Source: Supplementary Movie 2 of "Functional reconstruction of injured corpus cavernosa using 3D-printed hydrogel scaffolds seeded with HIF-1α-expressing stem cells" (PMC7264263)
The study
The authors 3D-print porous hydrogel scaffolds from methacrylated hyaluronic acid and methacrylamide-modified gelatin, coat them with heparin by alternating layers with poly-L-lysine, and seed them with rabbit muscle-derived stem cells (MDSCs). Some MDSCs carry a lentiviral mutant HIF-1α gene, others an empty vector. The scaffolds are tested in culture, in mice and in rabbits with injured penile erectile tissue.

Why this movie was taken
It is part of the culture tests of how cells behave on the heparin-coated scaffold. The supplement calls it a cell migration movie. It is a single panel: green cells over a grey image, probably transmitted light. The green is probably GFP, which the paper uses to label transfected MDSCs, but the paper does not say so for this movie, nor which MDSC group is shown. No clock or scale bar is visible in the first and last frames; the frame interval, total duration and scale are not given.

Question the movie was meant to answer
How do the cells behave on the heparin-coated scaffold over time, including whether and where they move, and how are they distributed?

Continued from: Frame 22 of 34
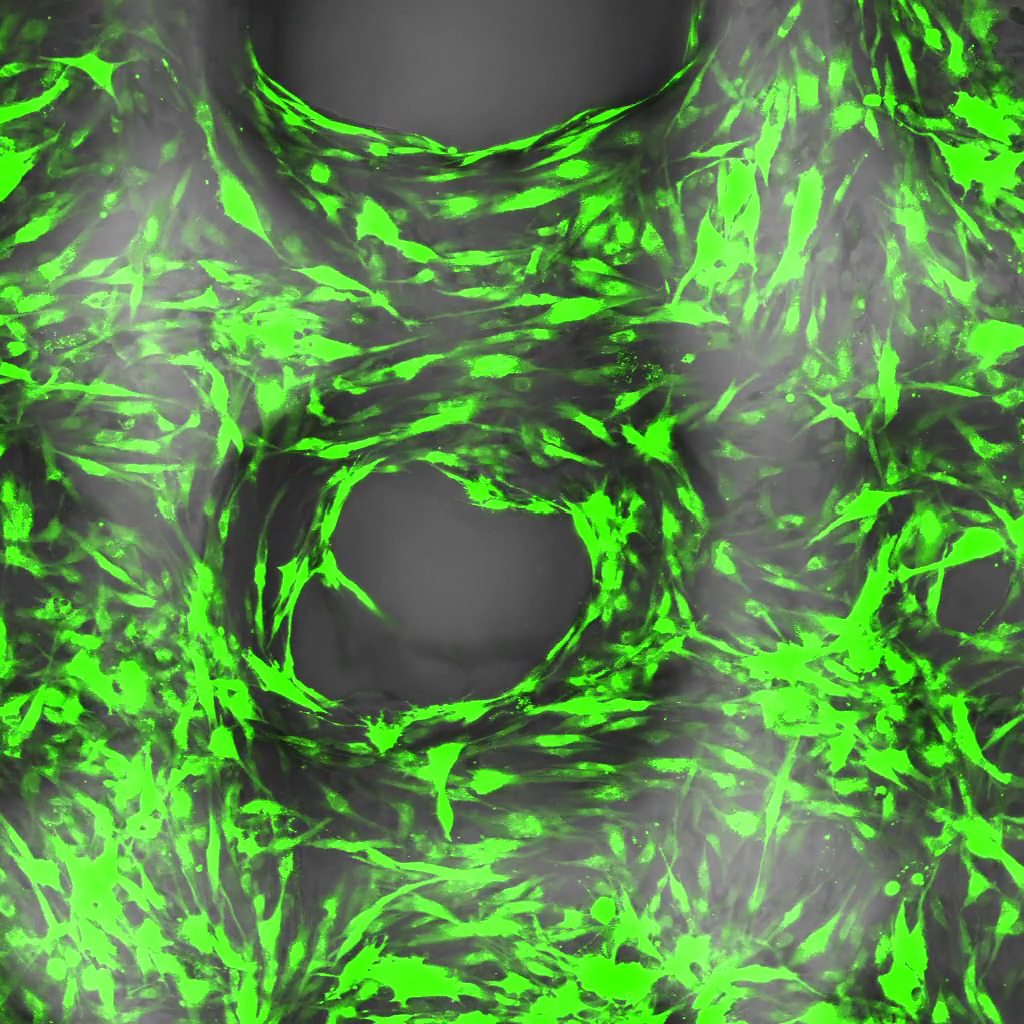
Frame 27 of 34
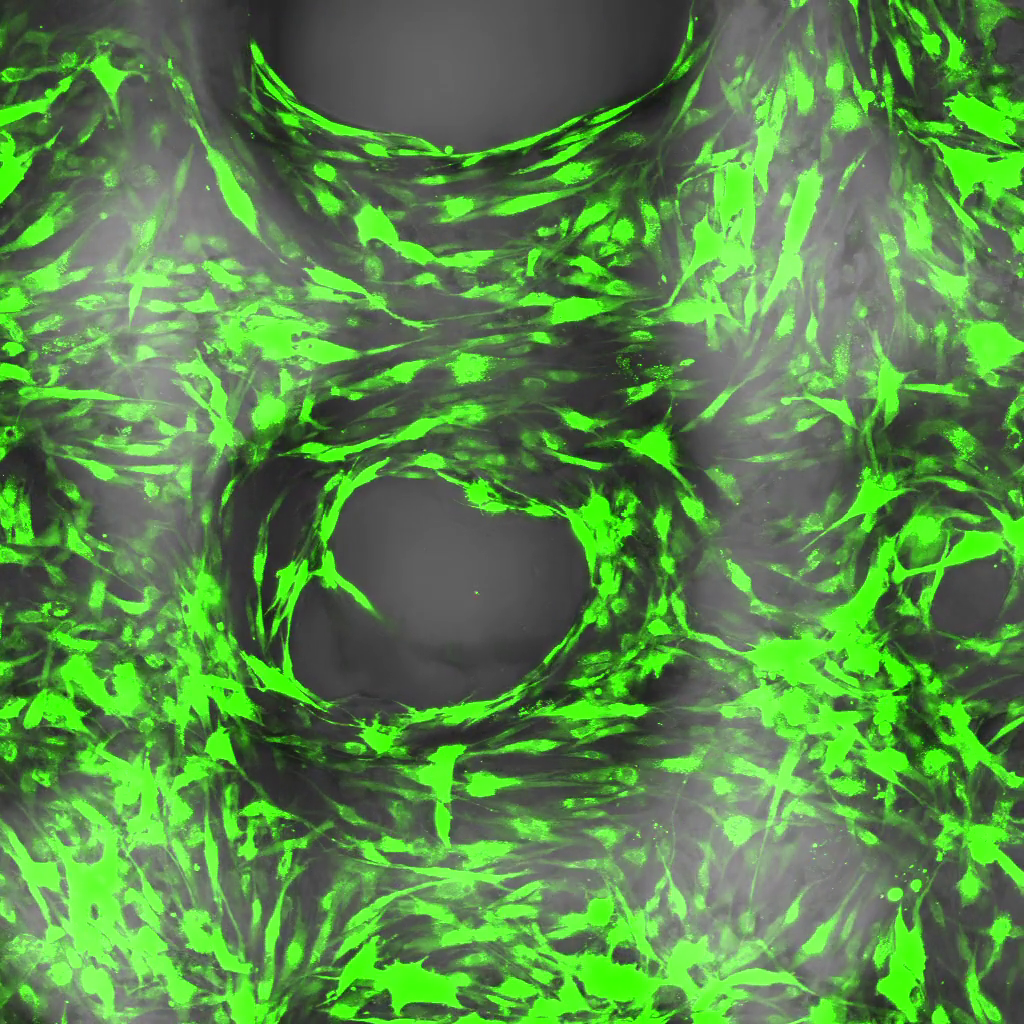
The stem cells still explore and take short steps along the struts without a shared direction, but the population has grown quieter: movement per frame is about half that of the opening frames. Crowding and firmer adhesion could each slow them; so could stress from imaging. On the sparse strut right of the central pore, a compact granular cell stretches into an oblique spindle, then shortens with its body displaced down the strut. If this is one cell, that sequence fits front extension followed by myosin-driven rear retraction. The pore rims barely shift here, so drift explains little of it.

The dense cluster below becomes joined to the rim-side cells by a thicker, more continuous process, probably a cell strengthening its adhesion along that route, though a neighbour sliding into line could look similar. Higher on the same strut, a star-shaped cell withdraws side arms into a wedge, while the upper-left multipolar cell draws in its long side arm and keeps one pointing downward.

The granular cell on the upper strut remains scattered, but the granular partner of the old fork has crawled up to its edge. Rim cells now nearly meet across the top of the central pore. The process in the pore has stopped lengthening.

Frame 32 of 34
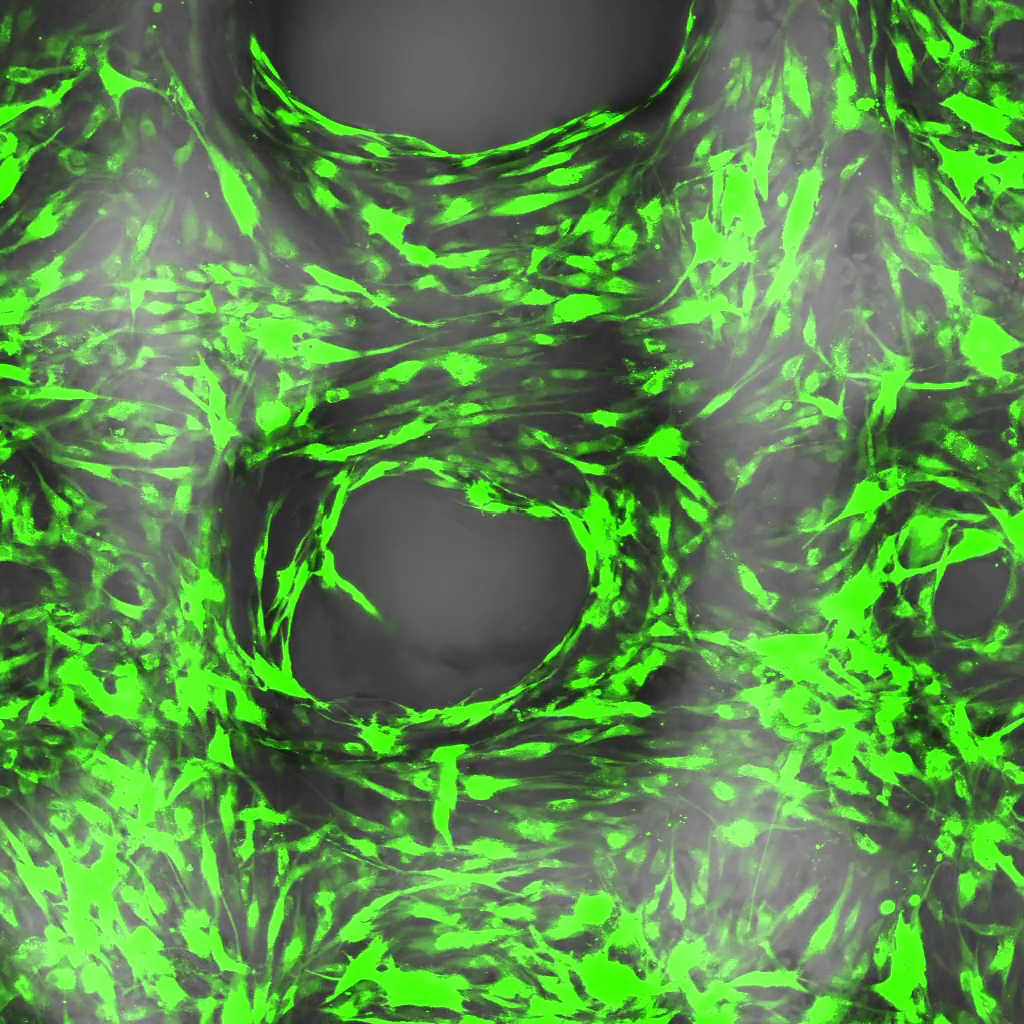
The stem cells rearrange contacts while filling in sparser ground. Above and right of the central pore, the bright star made by two overlapping cells sends a long tail down the strut; the tail thickens, then parts from the rounded body as a separate spindle. The simplest reading is that one of the two cells has slid out from under the other, because two were seen entering that star. On the right strut, the wedge-shaped cell raises a new arm, so its loss of arms was temporary. Beside it, a broader cell sends a long process toward the central pore, while a slender neighbour abuts its other side and can look like a second arm. The upper-left cell shortens its downward arm and extends one to a neighbouring spindle.

On the upper strut, the bright, pointed patch among the scattered granules is the granular partner of the old fork, which has crawled up into them. The original granular cell has not recovered, and its spots remain loose around the newcomer, so degeneration is still the better reading for it.

At the top of the central pore, rim cells now meet over the formerly bare stretch. The process in the pore is still anchored and no longer advancing, so edge adhesion persists alongside this local movement.

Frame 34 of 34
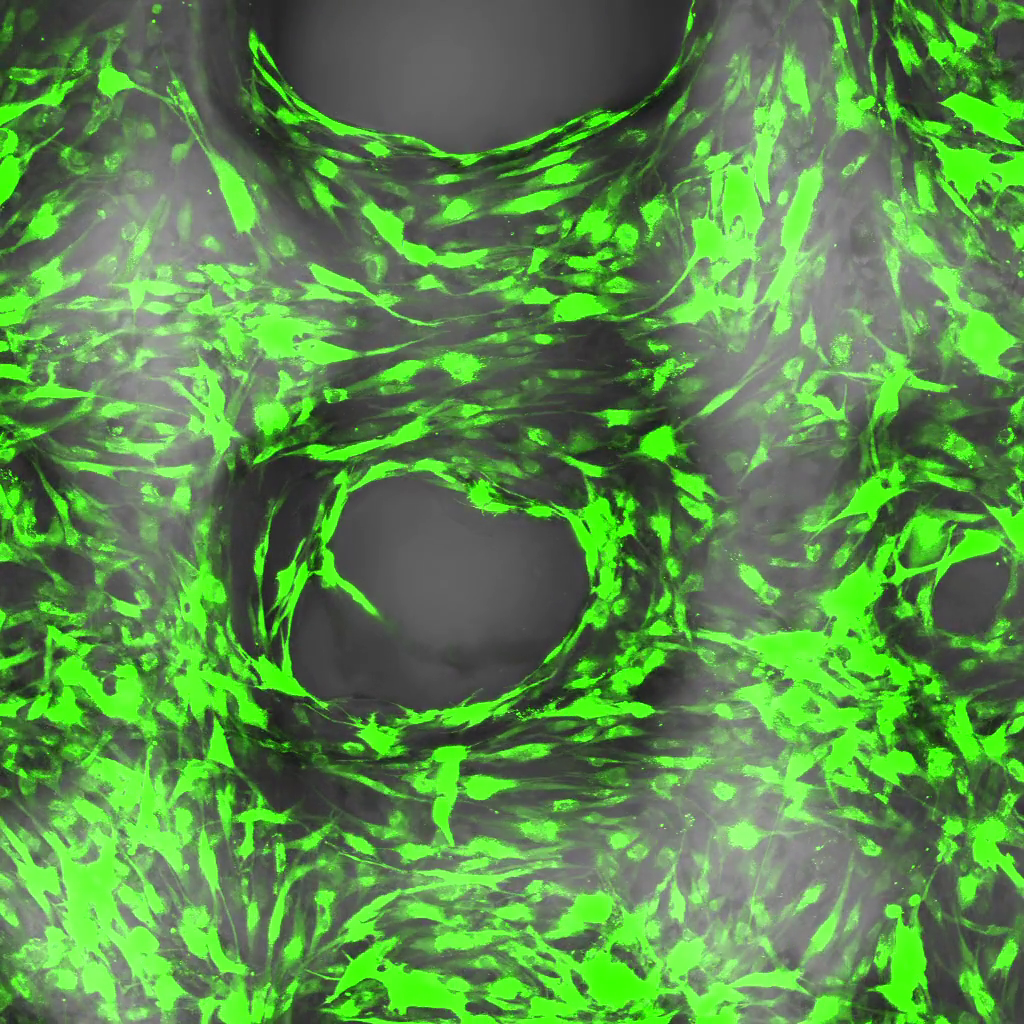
The stem cells end the movie reworking contacts locally while the population keeps its hold on the struts. On the right strut, the slender cell abutting the broader one pulls in its far end and becomes short and thick while its near end stays against that neighbour, probably as myosin shortens it toward a held contact. Above and right of the central pore, the spindle that parted from the rounded cell draws in its upper end and becomes compact and pointed, widening the gap. Two cells were seen entering that cluster, so this completes a separation rather than the loss of a tail.

On the upper strut, the newcomer moves deeper among the scattered granules; it may be crossing or contacting debris, but uptake cannot be seen. The rim cells remain aligned, and the process in the central pore holds the length it reached by mid-movie. Overall, the cells crawl short distances along the hydrogel, elongate and align around the pores, fill sparse struts and slow down, with no shared direction and no bridging of a main pore. Without an uncoated scaffold for comparison, this movie cannot attribute that behaviour to heparin.

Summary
Muscle-derived stem cells grip the hydrogel struts, extend and retract arms, exchange neighbours and move in short bouts. Actin-driven protrusion, integrin adhesion and myosin contraction probably power this, but none is labelled. Real times are unknown, so only frame numbers apply. At frame 1 the cells are already attached, crowded in some patches and sparse in others, and many are compact. By frame 5 individuals crawl on the sparse strut right of the central pore while rim cells hold. Cells then lengthen: the median length-to-width ratio of isolated labelled cells rises from about 1.8 at frame 1 to 2.7 at frame 17, easing to 2.3 by frame 34, while alignment along the central pore's curve keeps building. Movement per frame falls by about half between the opening frames and frame 22, then levels off. Several apparent shape changes were two touching cells parting or overlapping. The process in the central pore roughly doubles in visible length by frame 22, then holds, although its blurred tip means focus or tilt may contribute. No main pore is bridged.

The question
The movie partly answers the question. The cells stay attached, spread and motile. Individuals take short, often reversing steps along the struts (frames 4–5, 12 and 27), and a few travel farther, while the population aligns around the pores (compare frames 1, 12 and 34). After removing drift, average movement shows no lasting common direction. They occupy the struts unevenly and line the rims, leaving the main openings almost empty, but the distribution evens out: labelled cover on the sparse strut right of the central pore rises from about 13% to 32%, while the dense lower-left patch stays near 68–69%. This could reflect migration, division, spreading or focus. Speed and distance in real units cannot be given without scale and interval, and without an uncoated scaffold or known HIF-1α status neither can be credited.

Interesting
First, cells align in arcs several cell rows away from the pore edges while slowing down. Neighbours may pass on edge guidance, or the struts may carry tension; I am fairly confident of the alignment and slowing, not their cause, and crowding or imaging stress could slow cells too. Varying pore curvature and inhibiting myosin would test this.

Second, a gap in the cell lining at the top of the central pore begins to fill by about frame 17, when a faint cell appears on the rim, and rim cells from both sides meet there by frame 32. In a heparin-containing cryogel, pore filling by fibroblasts fitted a model of cells as tensioned chords (PMC3764044), and this may be an early step of that kind. I am moderately confident, since deformation or focus could mimic the slight inward shift. Longer depth-resolved imaging with matrix and actin staining would help.

Third, the granular cell on the upper strut breaks into loose spots and does not recover. A granular neighbour, first seen parting from a bright cell at frames 2–5, crawls more than a cell length between frames 17 and 34 and ends among them. I am fairly confident of that track, but not of why it goes there. It may be chance or contact with debris; death and lysosome dyes with sparse labelling could show whether it takes any up.

